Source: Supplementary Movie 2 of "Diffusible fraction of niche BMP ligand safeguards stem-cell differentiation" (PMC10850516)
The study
In the Drosophila testis, germline stem cells surround a small cluster of niche cells, the hub, at the testis tip; their daughters leave the hub and differentiate. The authors ask what the BMP ligand Dpp does outside the niche, by trapping it on hub cells or by knocking down its receptor Tkv in differentiating germ cells (bam>tkv RNAi).

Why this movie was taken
It is one of two long-term recordings of dissected, cultured testes, made with or without bam>tkv RNAi, to follow individual germ cells. It corresponds to Figure S4B; the caption does not give the genotype, so it is probably, but not certainly, the RNAi testis. Single grayscale panel; the signal is mCherry-Vasa, which marks germ cells. Confocal, 63x; stacks of 11 planes 2 µm apart were taken, but whether one plane or a projection is shown is not stated. One frame every 10 min, printed clock 0 to 970 min. Scale bar 10 µm. The hub is not labelled in the frames.

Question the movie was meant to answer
How do germ cells near the testis tip behave over about 16 h, in division, position and contact with their neighbours?

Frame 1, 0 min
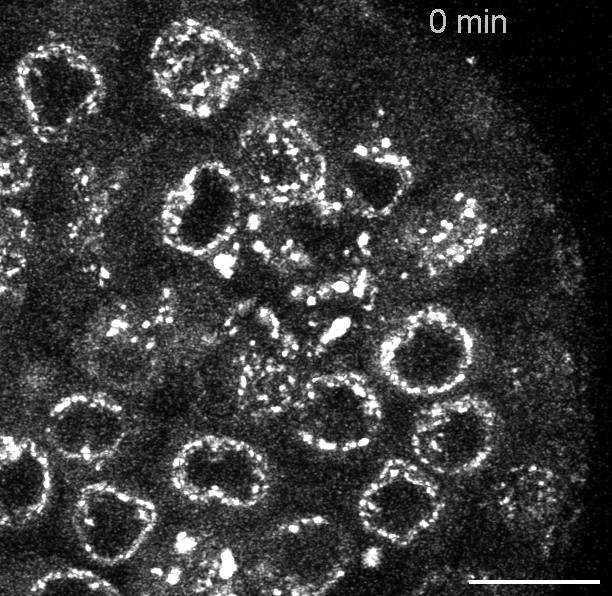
Germ cells near the testis tip are mostly between divisions here. mCherry-Vasa, an RNA helicase concentrated in the nuage, sits as granules on the outside of each nucleus, so many cells show a beaded ring about 6-7 µm across around a dark nuclear interior. Cells with granules scattered over a disc are probably cut near the top or bottom of the nucleus. The irregular bright clumps between rings could be large nuage bodies, dividing cells that have lost the perinuclear arrangement, or dying cells; one frame cannot decide.

In this tissue, hub cells secrete Dpp and other signals that keep attached stem cells undifferentiated. A daughter displaced from the hub becomes a gonialblast, is enclosed by two somatic cyst cells, and divides four times with incomplete cytokinesis, making 16 connected spermatogonia. Some spermatogonia can instead break apart and return to the niche. The hub and cyst cells lack Vasa, so they lie unseen in the dark spaces, and stem cells cannot yet be told from spermatogonia.

The experiment asks whether Dpp that escapes the niche acts through Tkv on differentiating cells. If this is the bam>tkv RNAi testis, those cells have reduced reception, and their divisions, movements and contacts over the next 16 h are the test.

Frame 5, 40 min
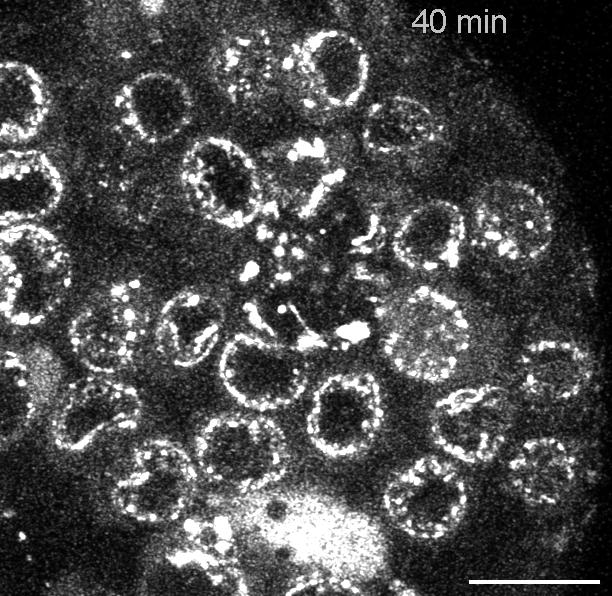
Two germ cells beside the central dark space probably divide here. At 0 min one has no perinuclear ring, only a band of Vasa granules about 7 µm long in diffuse haze. By 10 min the granules form two clusters, and by 20 two nuclei lie about 6 µm apart, in line with the dark space: the inner has a complete ring, while the outer is hazy and gains its ring by 40. On another side, one granular nucleus at 10 min gives way at 20 to two hazy zones with granule clusters facing each other. The outer zone has a ring by 40; the inner does not yet. Envelope breakdown and sharing of nuage would explain both, though depth changes can mimic single steps.

Other nuclei dent, fold and round up within 10 min, so their envelopes are pliable. The bright clumps around the space persist, shifting from blobs toward strands, which argues against mitosis as their main cause. The Vasa-free centre may be the hub.

Further away, an evenly Vasa-filled body appears by 20 min, fades at 30 and returns larger, with dark vacuole-like holes but no nuclear ring. It may be dying germ cells; the fading suggests movement through the focal plane.

Beside the clumps, another germ cell now has haze across its formerly dark nucleus: either mitotic entry or a section grazing the nuclear surface.

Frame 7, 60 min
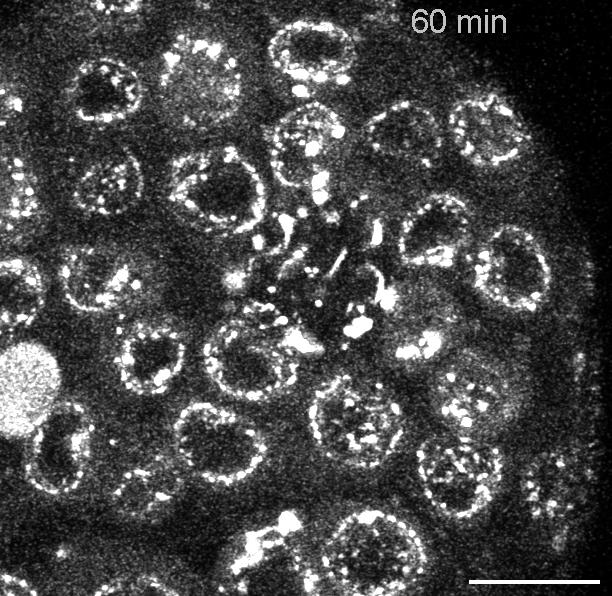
The germ cell flagged at 40 min beside the clumps is probably dividing. By 50 min it has lost its beaded ring, leaving diffuse Vasa with strands of granules stretched away from the dark centre. By 60 min two hazy zones lie along that axis, each with clustered granules, as expected if the nuclear envelope broke down and nuage went to two daughters. A neighbour's ring also vanished there, so the outer zone could be that neighbour grazed by the section. If the dark centre is the hub, this would be a stem cell dividing perpendicular to it, as they usually do.

Across the clumps, the inner of the two hazy zones first seen at 20 min regains a ring by 60, with large granules still attached. Its outer partner already had one, and the two nuclei now lie about 7 µm apart in line with the centre. This paired recovery supports a finished division, and means some clumps were mitotic nuage.

The vacuolated body disappears within 10 min, and a smooth, Vasa-filled sphere shows elsewhere, near where similar bodies appeared at 10 and 40 min. Movement through depth explains this better than clearance; the sphere may be another dying germ cell.

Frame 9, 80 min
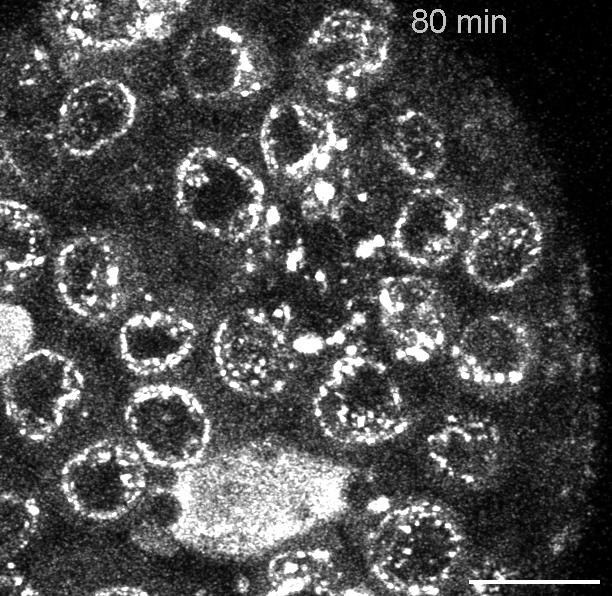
The germ cell suspected of dividing beside the clumps has now probably finished mitosis. At 70 min both hazy zones still carry scattered granules. By 80 min each holds a separate nucleus, about 5 µm across and smaller than most neighbours, with Vasa granules gathering around it: a granular disc next to the dark centre and a clearer ring farther out. Nuclear envelopes have presumably re-formed, with the inherited nuage settling back onto them. A depth shift remains possible, but this paired recovery weakens the grazed-neighbour reading. If the centre is the hub, one daughter stays beside it and the other lies away from it; connection between them is not visible.

Farther off, a Vasa-filled body spreads into view to about 13 µm by 80 min, with dark vacuole-like holes and no perinuclear ring. That size suggests several dying germ cells, perhaps a whole cyst, moving into the section. Adjacent nuclei keep intact rings, and the earlier sphere persists, so neither body shows rapid clearance.

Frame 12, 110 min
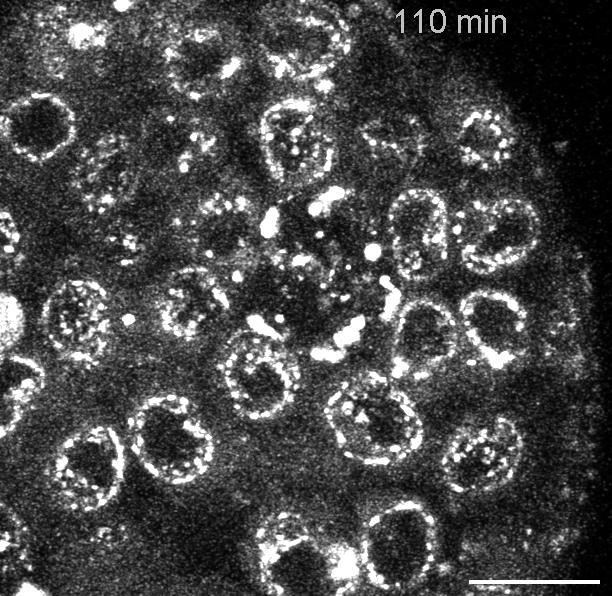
The germ cells around the Vasa-free centre look increasingly like stem cells on a hub. Their bright clumps, scattered at 80 min, now border a space about 10-12 µm across as plates 2-3 µm long, mostly between that space and a neighbouring nucleus. This favours large Vasa-rich bodies held at each cell's hub-facing side over random debris, though what anchors them is unknown and fine granules inside the space remain unexplained.

The two presumed daughters of the 50-80 min division now both show clear perinuclear rings, the inner having regained its ring by 100 min, which strengthens the division reading. They remain side by side, so neither separation nor departure of the outer cell is visible yet.

On the opposite side of the hub, another germ cell is probably entering division. Its ring, nearly 8 µm across, thins at 90 min and breaks into hazy, scattered granules by 100. By 110 these lie in two groups about 5 µm apart, one close to the hub and one farther out, as if nuage is being shared between two daughters. Two separate rings would be needed to exclude a shift in depth.

The Vasa-filled body fades steadily and is gone by 110 min, probably having left the plane, although clearance of dying cells is possible.

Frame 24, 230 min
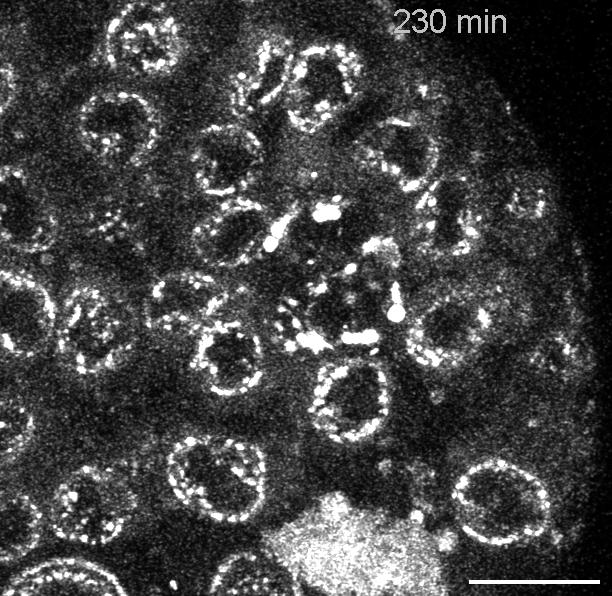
The germ cell that lost its ring at 100 min on the far side of the hub has probably completed division. By 120 min two ringed nuclei, each about 5 µm across, lie 6-7 µm apart, with dense Vasa clusters on the sides facing each other. One is by the hub and the other farther out, along an axis tilted from the direct line away from the hub. The inner nucleus loses its clear ring from 150 to 190 min and shows one again at 200, probably a change of depth.

Farther from the hub, a whole cluster of germ cells is probably dying. From 150-160 min a faint Vasa-filled body comes into view, about 14 µm across by 190 and still that wide at 230. Early on, beaded outlines show through its haze, and a rounder, dimmer zone about 6 µm wide lies at one end at 180-190, so it may hold separate cells or overlap living nuclei. It then looks even, brightens steadily and turns lumpy, with small fragments beside it, between 210 and 230 min. That suggests breakdown, although drift into focus could add brightness. Spermatogonial cysts can die as a unit (PMC5577909), so this alone does not implicate lost Tkv.

The hub-facing Vasa plates stretch and briefly align into an arc at 210 min, staying at the hub border. Behind them one nucleus leaves the plane and its neighbour moves closer to the hub, perhaps taking its place.

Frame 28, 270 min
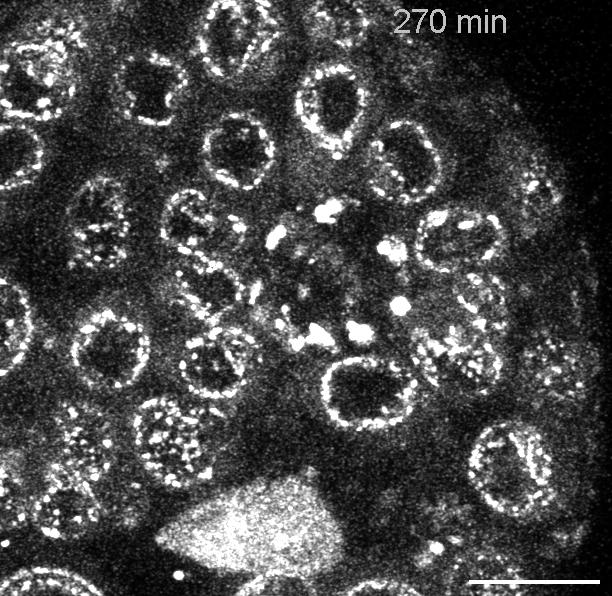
The germ cells keep their Vasa-rich bodies at the hub border while these bodies change shape. The long plates of 230 min shorten into about six compact clumps around the hub, and one with a thin tail has become a sphere about 1.5 µm across by 260 min. Such rounding suggests loosely held, perhaps liquid-like material pulled out and then relaxing, though tilt of the plates could contribute. Below them, a presumed stem cell stays in place while its nucleus dents, rounds and finally flattens along the hub.

On another side of the hub, a germ cell loses its clear ring between 250 and 270 min, leaving scattered granules and haze. It may be entering mitosis, or its nucleus may be grazed by the section.

The presumed dying cluster remains about 14 µm across and slides roughly 8 µm past the hub as one tapered unit. Its outline smooths again, so the lumpiness at 230 min was not the start of progressive breakdown; death itself remains unproven.

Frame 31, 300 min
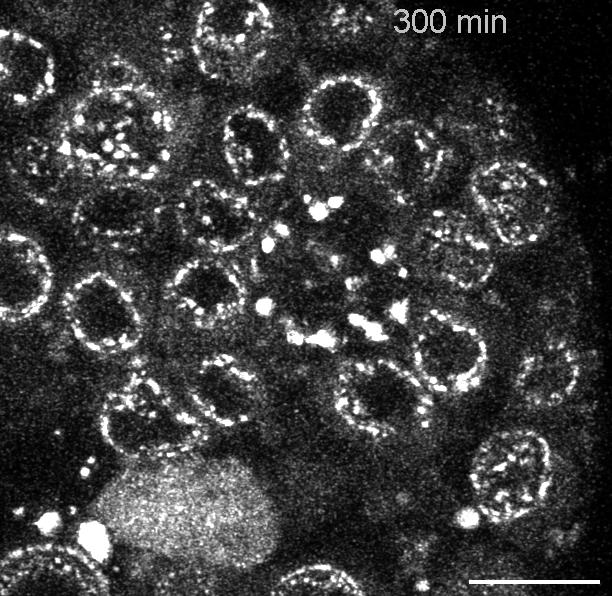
The probable dying cluster still shows no sign of breaking down, but the tissue beside it changes. Its evenly Vasa-filled mass slides about 6 µm, dims and becomes blunter by 300 min, still without perinuclear rings. The intact germ cell next to it keeps its nucleus against the mass's edge; that nucleus flattens along it by 290 min, as if pressed. At the mass's tapered end, a Vasa-dense clump about 3 µm across appears by 290 min, with two clumps there by 300, while nearby nuclei vanish. These may be germ-cell debris, perhaps engulfed by cyst cells, but so abrupt a change more likely reflects depth drift.

At the hub, the germ cells' Vasa bodies briefly become spiky and strand-like, then compact again without leaving the border, supporting reversible deformation. The mitosis candidate at 270 min shows an oval ring by 280 beside a smaller ringed nucleus. Both positions already held granules, and both rings are complete within 10 min, faster than in the earlier paired recoveries, so a depth shift is likelier than division. The neighbouring presumed stem cell's nucleus folds sharply, then rounds up in place.

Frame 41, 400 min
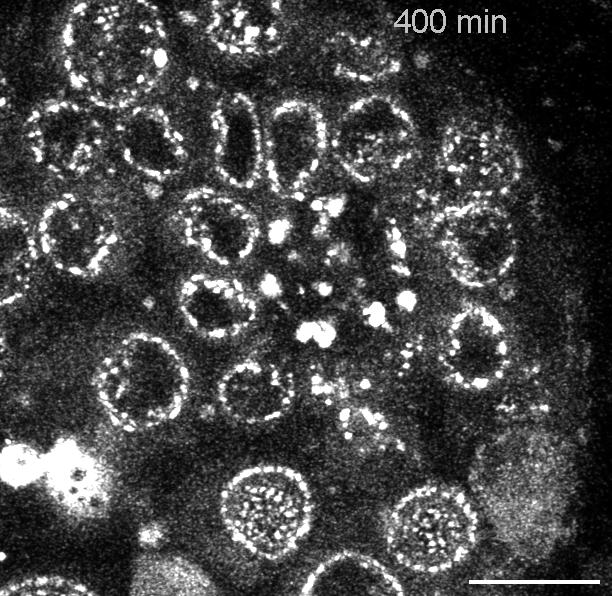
A presumed stem cell bordering the hub may be entering division. Its nucleus rounds and keeps a complete Vasa ring through 380 min, breaks into loose granules in haze by 390, and by 400 has only two loose groups of granules on an axis leading away from the hub. Nuclear-envelope breakdown would release perinuclear nuage this way. Neighbouring rings stay sharp, which argues against whole-tissue drift, but this cell alone could have left the plane; two re-formed nuclei would be the test.

The Vasa-filled mass turns, becomes lobed with small bodies beside it by 350 min, and mostly leaves view by 380. Very bright, vacuolated bodies appear nearby from 390, too abruptly to link confidently to its breakdown. The germ cell it seemed to press against regains a round nucleus by 320 and stays intact, so that deformation was reversible.

Vasa bodies remain around the hub, still reshaping, while two nuclei beyond it become elongated side by side, probably from crowding.

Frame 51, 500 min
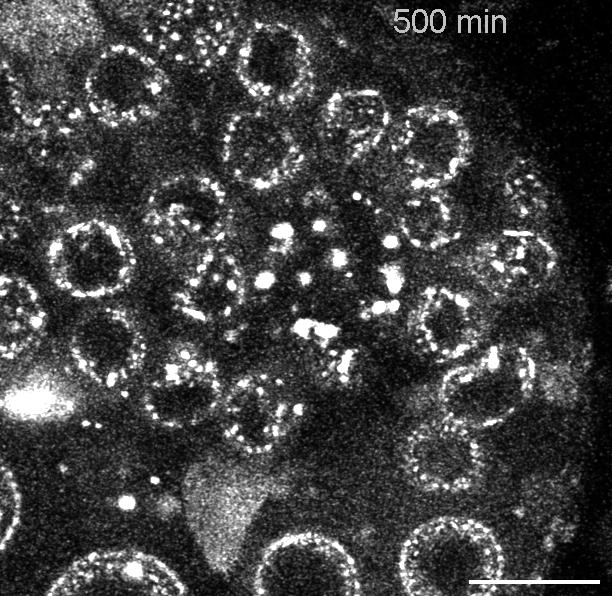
Two germ cells probably divide here. The presumed stem cell flagged at 400 min passes its test: by 420 min two nuclei lie in line, one against the hub and a fainter one beyond it, their Vasa granules still bunched to one side. The inner daughter stays by the hub, though its ring is lost to scattered granules by 500. The outer one slides about 8 µm around the hub without moving farther from it, so leaving the hub border does not mean prompt departure.

Farther out, a germ cell about 10 µm from the hub keeps a complete 7 µm ring until 410 min, has only loose granules at 420, and shows two separating granule clusters at 430. Paired hazy nuclei follow by 450 and become beaded rings about 5 µm across by 490-500. As in the earlier pairs, granules lie on the sides where the two nuclei face each other. Nuclear envelopes thus seem to re-form first, with nuage spreading over them more slowly. Whether this cell is a gonialblast or spermatogonium is unclear.

The Vasa-filled mass vanishes and returns, favouring depth drift over clearance.

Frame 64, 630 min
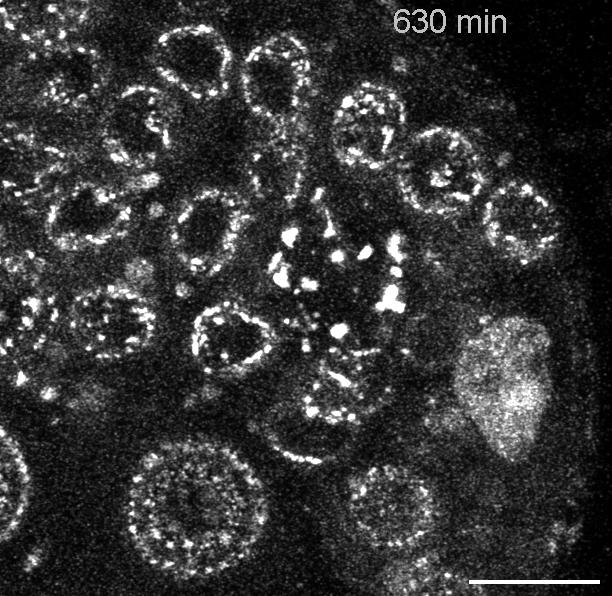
Germ cells rearrange around the hub without a convincing division. Three nuclei line one side at 540 min, probably daughters of the two recent divisions. By 590 the one from the farther pair has slid about 6 µm along and roughly 4 µm away from the hub, the nucleus nearest the hub has faded, probably in depth, and the third, the presumed outer stem-cell daughter, has moved only about 3 µm along the border. Vasa bodies nearly encircle the hub by 610. A beaded row persists along one border even when no nucleus is visible directly behind it, so anchorage to the hub-facing cell edge is likelier than to a nearby nucleus.

At least two Vasa-filled masses coexist from 560 to 610. The one below the hub becomes a smooth ellipse, shrinks and is absent from 620. An adjacent nucleus about 10-11 µm across moves inward, changing from ring to granular disc. It is probably a spermatocyte: for much of the interval it carries one large bright granule at its rim, like the Vasa-rich piNG-bodies of spermatocytes (PMC9002060). The shared shift favours depth movement over clearance. If the masses are dying cysts, acid-stable mCherry could keep them bright. Intensely Vasa-rich clumps conspicuous at 540-560 are gone by 590, possibly debris.

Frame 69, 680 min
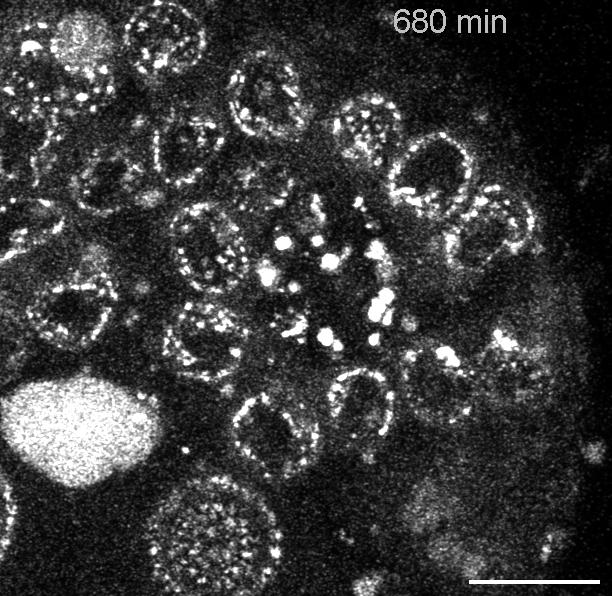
A germ cell just below and beside the hub may be dividing, probably a stem cell. Its nucleus has a clear ring at 640 min and gathers Vasa into a bright hub-side cap at 650. By 660-670 the ring is lost, leaving haze and clumped granules. By 680 two hazy nuclei lie about 6 µm apart, roughly along an axis leading away from the hub, each with a bright Vasa clump at one edge. That fits nuage shared between two daughters before it spreads over re-formed envelopes. However, the Vasa-filled mass beside this cell fades over the same interval, so a depth shift could have exposed a second germ cell; two complete rings later would help.

On the opposite side, another Vasa-filled mass appears at 640, nearly vanishes at 650, then broadens to about 12 µm and brightens strongly. This reversal favours movement through depth over new death. Surface granules might be debris or captured nuage.

Vasa bodies around the hub round up again, with several over its interior, possibly on germ-cell surfaces overlapping the hub.

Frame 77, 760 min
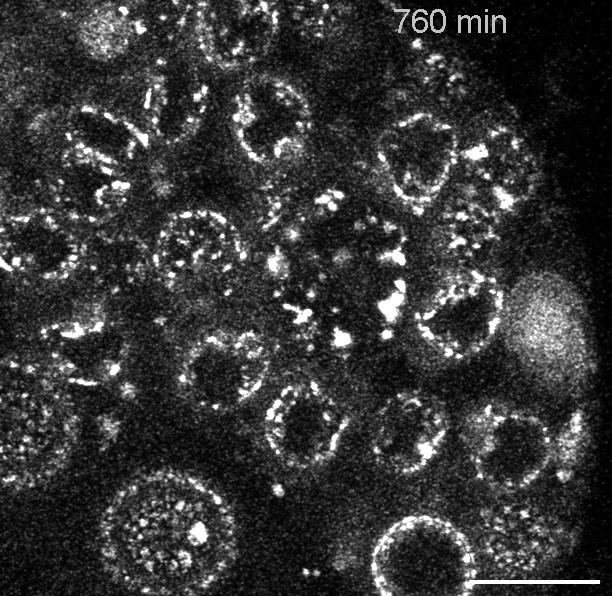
The stem-cell candidate below the hub has now probably completed division, meeting the two-ring test. Its outer nucleus regains a ring by 710 min, and by 760 both have beaded rings about 5-6 µm across; the inner still carries a dense Vasa clump, as if inherited nuage had not fully spread. The pair, now about 8 µm apart, lies slightly farther from the hub, though membrane contact with it cannot be seen. A germ cell formerly just hubward of them leaves the plane by 730, so depth change still tempers this reading.

On the adjacent hub side, an intact germ cell slides about 6 µm around the border, mostly after 710, and settles behind a large Vasa plate. A Vasa-filled mass enters view beyond it from 720; whether it pushes is unknown.

The opposite mass shrinks to a smooth circle by 690 and is gone by 710, while the nearby large nucleus changes from granular disc to ring by 720. That again favours depth movement over clearance. Vasa bodies over the hub interior also fade, while border plates persist.

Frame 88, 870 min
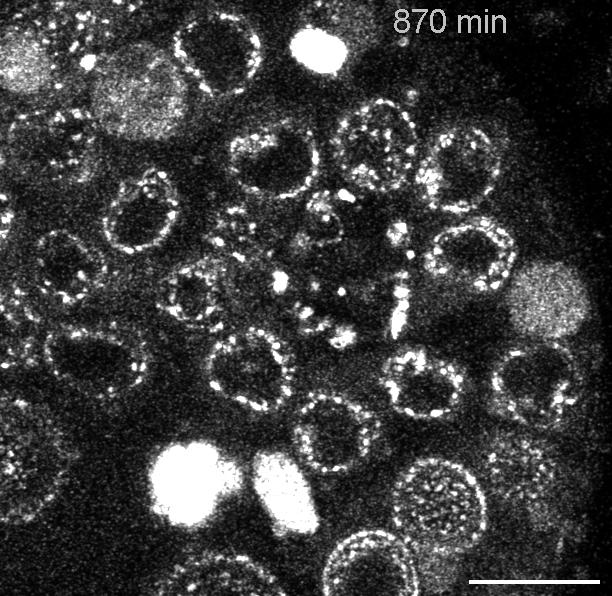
Compact, intensely Vasa-filled bodies now lie among living germ cells, probably dying cells or their debris in a denser state than the paler masses. One stays near the far edge from 800 min. Below the hub, a 7 µm long ellipse appears by 850, and a lobed body of similar size beside it by 870. Neighbouring germ cells keep intact rings. Shrinkage during death, or packaging inside cyst cells, could concentrate mCherry. However, the large spermatocyte-like nucleus bordering that gap shifts away meanwhile, so the bodies may have arrived from another depth; no living cell is seen becoming one.

The presumed daughter pair cannot be followed through this interval. Its inner nucleus becomes a compact granular disc at 770-780 min and fades to a few granules by 800, as if leaving the plane, while a different ringed nucleus appears about 5 µm away and nearer the hub. The outer nucleus also changes position abruptly at 810. Two nuclei 8-9 µm apart lie there at 870, but they need not be sisters, so neither lasting attachment nor dispersal is shown.

Another nucleus appears above the hub at 780 beside an intact ring, favouring depth entry over division. Vasa bodies align into a row along one hub border by 800-850, then partly break up, showing continued reshaping at the contact.

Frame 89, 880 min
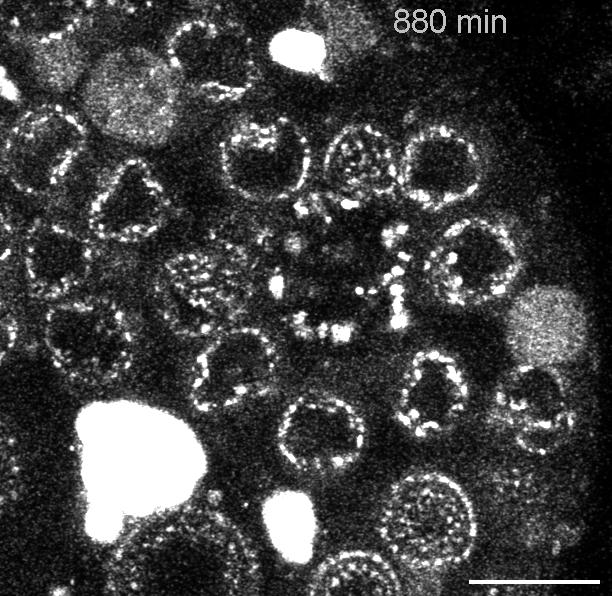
A dense Vasa-filled body below the hub is probably a larger dying germ-cell mass than it seemed. In 10 min it goes from a lobed section about 6-7 µm across to a smooth one about 9-10 µm, with a small lobe attached, and its centre moves 4-5 µm, mostly past the hub rather than away from it. New synthesis could hardly do this so quickly. Drift to a wider level is likelier, since one large spermatocyte-like nucleus disappears while another moves in against the mass, though fusion of neighbouring debris is possible. This size, close to the paler masses, weakens my suggestion at 870 min that compaction explains its brightness; saturation hides any cell boundaries within it.

Intact germ cells deform without visible death: one nucleus becomes triangular and two are dented. One at the far edge now shows a double ring, either a deep fold or an overlapping nucleus, with no evidence of division. Beside the hub, a ring becomes a granular disc, fitting a depth shift. Vasa bodies stay at the hub border, where lower clumps align into a short row.

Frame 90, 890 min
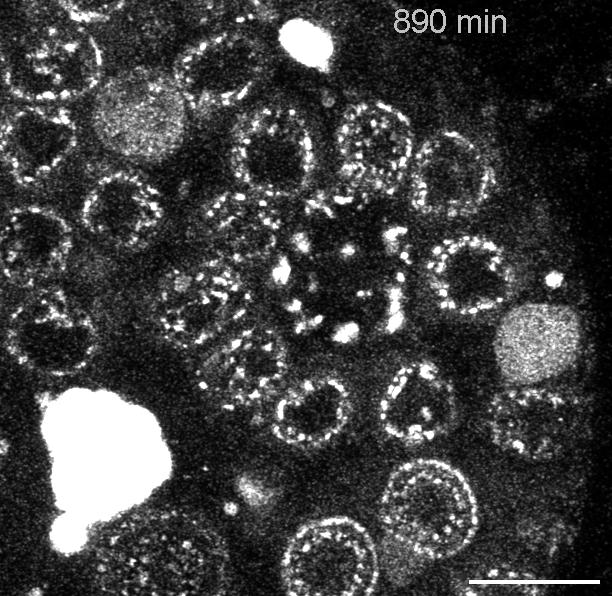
The dense Vasa-filled mass below the hub probably changes little, while the section through the tissue shifts. It stays about 9-10 µm wide, its edge turns scalloped and its lobe gains a neck as both slide 2-3 µm, ending slightly farther from the hub. This could be early fragmentation, but earlier lumpiness reversed. The separate dense ellipse disappears within 10 min, leaving a faint patch about 2-3 µm across. Such rapid digestion is unlikely: the large spermatocyte-like nucleus nearby changes from ring to granular disc, so the ellipse probably left the plane.

On the hub side facing the mass, a ringed nucleus breaks into scattered granules, and another appears above the granular neighbour. Mitotic entry is possible for the first, but the shared change favours sections grazing several nuclei. At the far edge, the double ring becomes one granular disc, giving no support for division. The triangular nucleus rounds up, so its deformation was reversible. Vasa bodies stay around the hub, though their lower row separates into clumps.

